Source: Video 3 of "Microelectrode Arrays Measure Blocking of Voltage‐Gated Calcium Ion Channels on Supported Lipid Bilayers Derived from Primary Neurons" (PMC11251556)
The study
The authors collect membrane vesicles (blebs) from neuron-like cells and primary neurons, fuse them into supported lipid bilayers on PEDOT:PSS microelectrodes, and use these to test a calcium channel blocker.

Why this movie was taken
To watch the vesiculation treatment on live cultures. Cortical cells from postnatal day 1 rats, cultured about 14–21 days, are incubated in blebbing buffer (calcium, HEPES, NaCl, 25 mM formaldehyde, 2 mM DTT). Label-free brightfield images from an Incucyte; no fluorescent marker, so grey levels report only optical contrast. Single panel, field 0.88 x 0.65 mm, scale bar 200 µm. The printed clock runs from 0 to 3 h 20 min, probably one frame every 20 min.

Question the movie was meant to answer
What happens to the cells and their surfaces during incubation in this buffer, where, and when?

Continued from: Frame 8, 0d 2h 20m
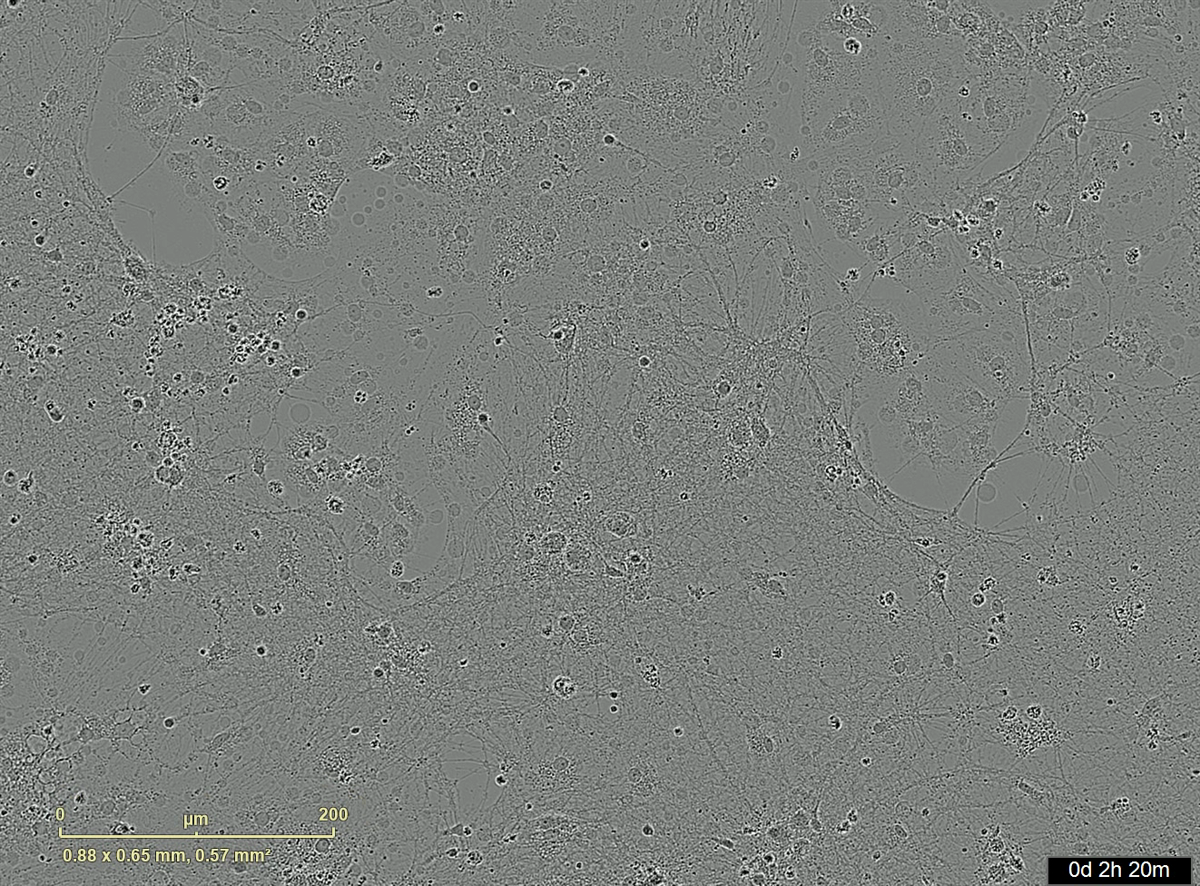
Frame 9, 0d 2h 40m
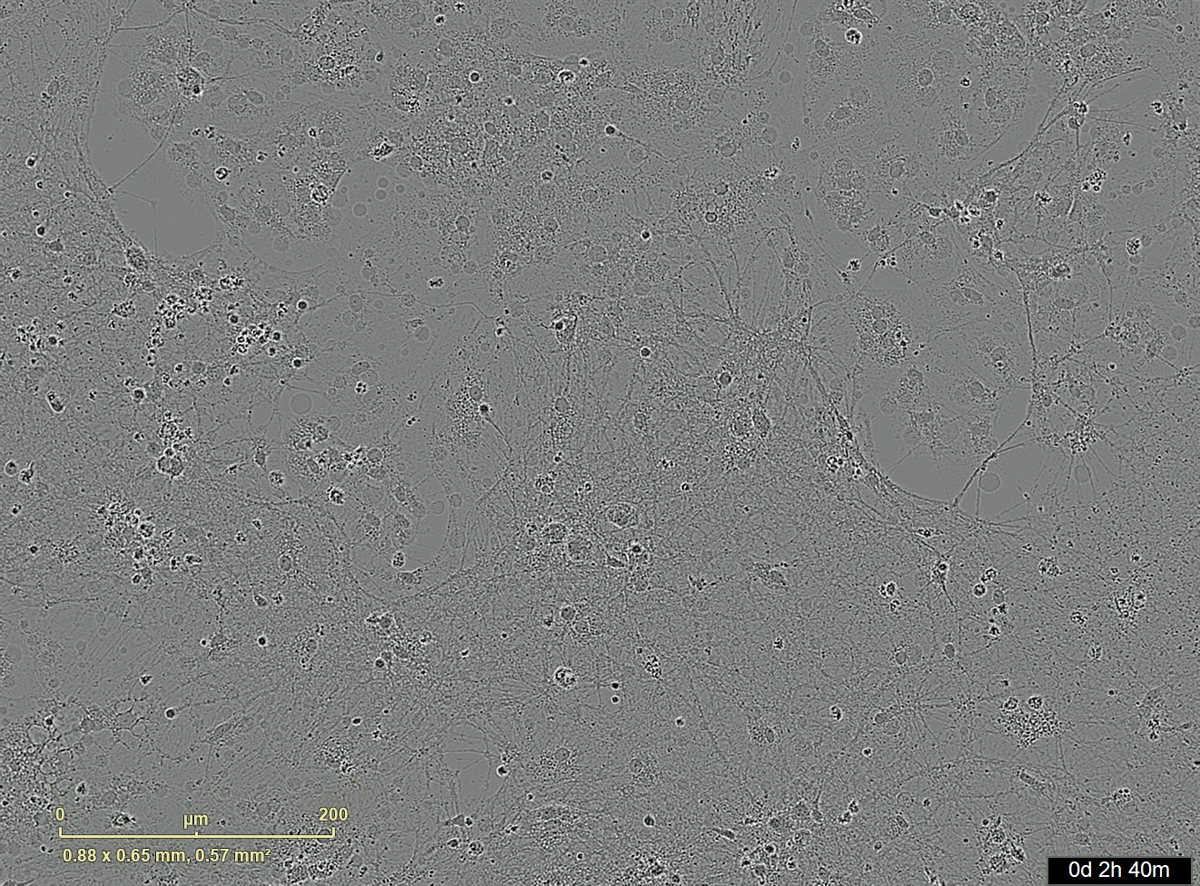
The redistribution between blebs continues: the large ones gain while another small one is lost. On the smooth sheet beside the upper-left gap, the sphere that had begun shrinking falls from about 5 µm to a dark dot no more than 3 µm wide, while its larger neighbour grows to about 9 µm. That leaves a trio of well-separated spheres on this part of the sheet. The sphere beside the neurite loop reaches about 15.5 µm and the one against the right-hand bundle about 14.5 µm, without moving. The gradual shrinkage before the collapse argues for emptying rather than sudden bursting or detachment.

This loss differs from ordinary bleb retraction. In living cells, a new actin cortex forms under the bleb and pulls it back over 1–2 minutes (PMC4632591), and it does so whatever the bleb's size. Here most large blebs persist and grow for over two hours and only small ones disappear, which fits a fixed cytoskeleton that no longer retracts blebs, leaving membrane tension and pressure to sort them by size. The refractile clusters, neuron-like soma and flat-cell margins stay in register, and no mass release is visible.

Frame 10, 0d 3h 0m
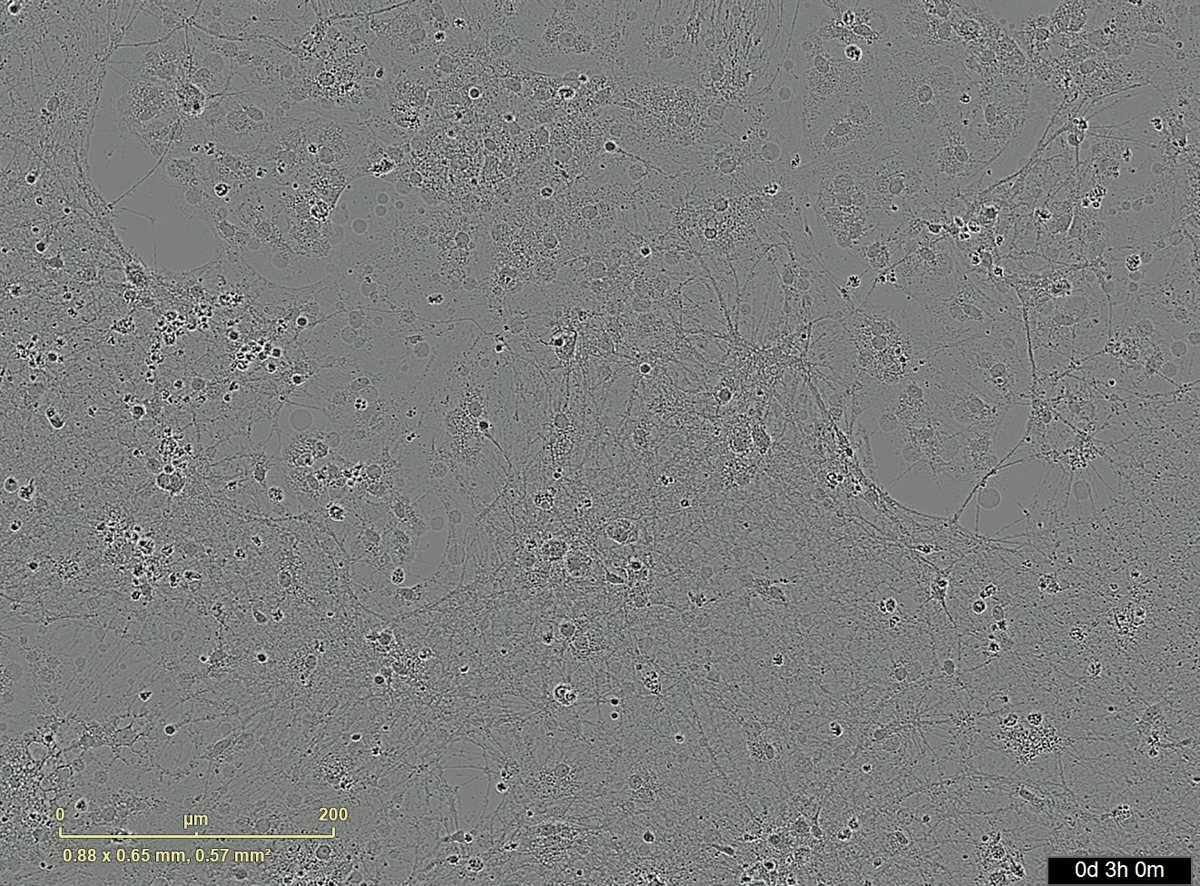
The surviving large blebs keep gaining size, a little more slowly in some places. The sphere beside the neurite loop widens from about 15.5 to 16 µm and the one against the right-hand neurite bundle from about 14.5 to 15.5 µm, both fixed in place. These steps are small, but the rims are clear and nearby refractile bodies do not broaden with them, so filling is more likely than a focus effect.

On the smooth sheet beside the upper-left gap, the trio of pale spheres keeps its spacing once the whole-field shift is discounted. Its largest member grows to about 10 µm, while the other two, which lie close together and are nearly equal at about 7.5 µm, gain little. Equal neighbours would have no pressure difference to drive transfer between them, which fits the size-sorting seen earlier. Independently floating vesicles would be unlikely to keep this arrangement, so these are probably still tethered or stuck down. The gap stays essentially empty, and the kinked filament and thick neurites hold their shape. Any vesicles already carried out of focus would be missed, so harvesting may depend on release or detachment that is not visible here.

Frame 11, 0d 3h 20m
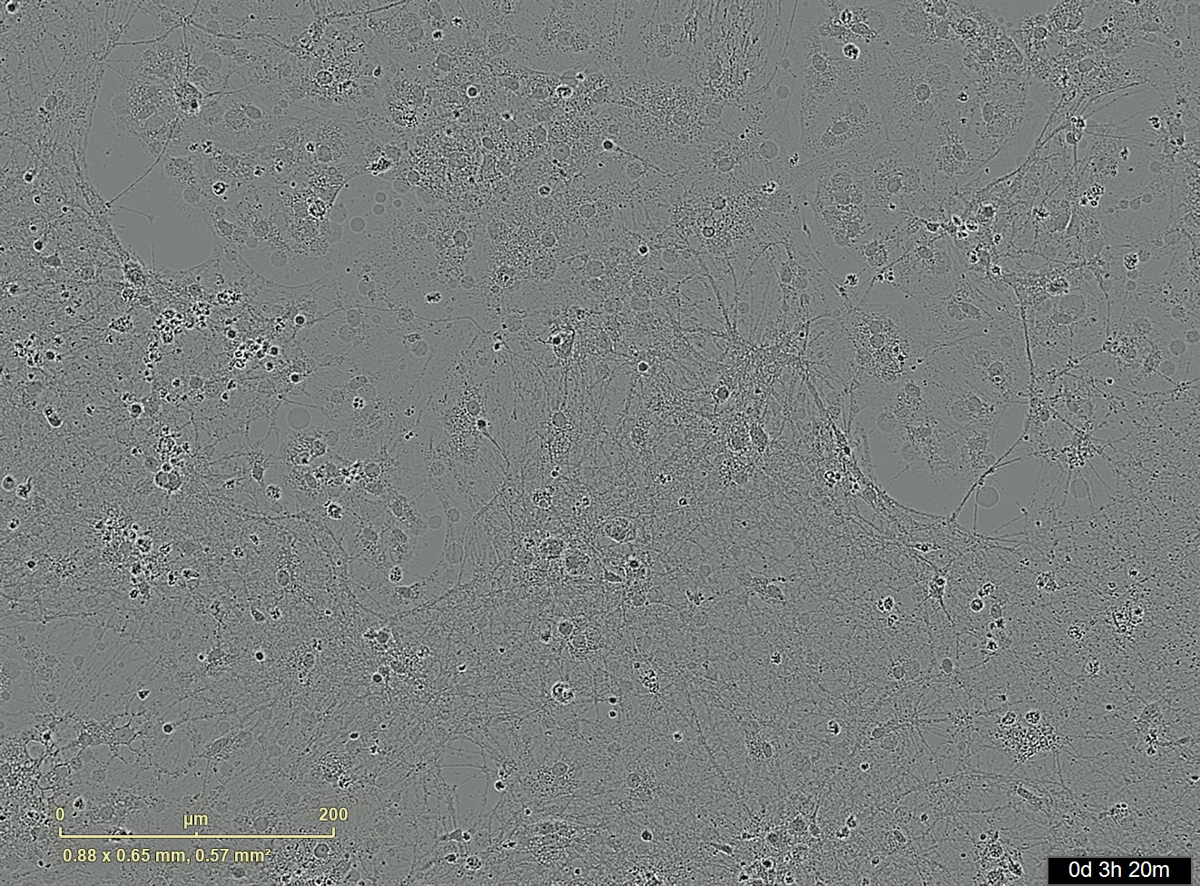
The flat, probably astrocytic cells end the recording still carrying their blebs, and filling has now nearly stopped, with no visible burst or mass release. The spheres beside the neurite loop and against the right-hand bundle stay at about 16 µm, with steps too small to separate from measurement error. Beside the upper-left gap, the trio of pale spheres keeps its spacing and gains a few tenths of a micrometre at most.

Over the whole run, the membrane blistered within the first 20 minutes, then coarsened for almost three hours: large blebs grew in place, some roughly doubling or tripling in diameter, while small neighbours merged or emptied. Thick neurite bundles and flat-cell margins kept their shape, but fine neurites thinned or broke and one filament was pulled taut during the first hour. A plausible reading is that formaldehyde locked the cytoskeleton progressively, while membrane and cytosol stayed mobile and redistributed between connected blebs. Because large blebs are clearest on flat cells, a harvest from this culture could include much glial membrane alongside neuronal membrane, although brightfield cannot identify its source or show the necks.

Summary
Rat cortical neurons and broad, probably astrocytic cells share this culture. A plasma membrane normally stays pinned to its actin cortex; where that attachment fails, cell pressure can push the membrane out as a cytosol-filled bleb. At 0 min, the neurites were continuous and the flat sheets largely smooth. By 20 min, the flat cells were peppered with pale, round bodies, most likely blebs, up to about 8 µm wide. From then until about 3 h, large spheres grew steadily in place: one beside a neurite loop from 8 to 16 µm, one against the right-hand neurite bundle from 7 to 16 µm, and one on the upper-left sheet from 3.5 to 10 µm. Over the same period smaller neighbours merged with them or shrank away. Growth nearly stopped only in the last 20 min. Thick neurite bundles and flat-cell margins kept their shape, but many fine neurites became faint or dotted, and a kinked filament in the upper-left gap shifted about 20 µm and straightened before stopping at 1 h. This fits membrane and cytosol staying mobile over a cytoskeleton that formaldehyde stiffens progressively.

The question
The movie answers this partly. It shows where and when surfaces change: round bodies appear mainly over the flat cells between 0 and 20 min, smaller ones are resolvable across the neurite mesh by 40 min, and the population then coarsens until about 3 h. The flat cells neither round up nor visibly retract. Contrast alone cannot separate surface blebs from swollen internal vacuoles or show necks, although spheres that gain membrane or shrink in place are most simply explained if many stay connected to their cells. Release is unproven: the upper-left gap stays almost empty, but vesicles out of focus would be missed; in other cell types the same recipe yields vesicles free in the buffer within 2 h (PMC10934252). Without an untreated culture, the buffer's role is inferred from timing, and the 20-minute interval hides when blebbing began.

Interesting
1. Large blebs grow at the expense of small ones. At the upper-left gap margin, one sphere shrank from about 8 µm to a dot by 2 h while its neighbour grew, and on the nearby sheet a 5.5 µm sphere emptied by 2 h 40 min beside one that reached 10 µm. Pressure-driven transfer through shared cytoplasm is a plausible cause, because small blebs need higher pressure at equal tension. Confidence is high for the size changes and low for the mechanism. Bleaching a cytosolic dye in single blebs would test for open necks.

2. Large spheres are clearest on flat, probably astrocytic cells, so harvested vesicles could contain much glial membrane, diluting neuronal calcium channels. Confidence is moderate, because dense neurites may hide neuronal blebs, and neuron-like SH-SY5Y cells in the authors' companion movie also carry large spheres by 1 h 30 min. Cell-type reporters during blebbing, and neuronal and glial markers on harvested vesicles, would test this.

3. Fine neurites respond differently from thick bundles: they fade, become dotted or break, and the kinked filament was pulled taut in the first hour, so tension persisted until then. Confidence is high for the filament's movement and moderate for beading, since a contrast change could mimic it. Live microtubule and membrane markers, and buffers lacking formaldehyde or DTT, would separate membrane beading from cytoskeletal failure.

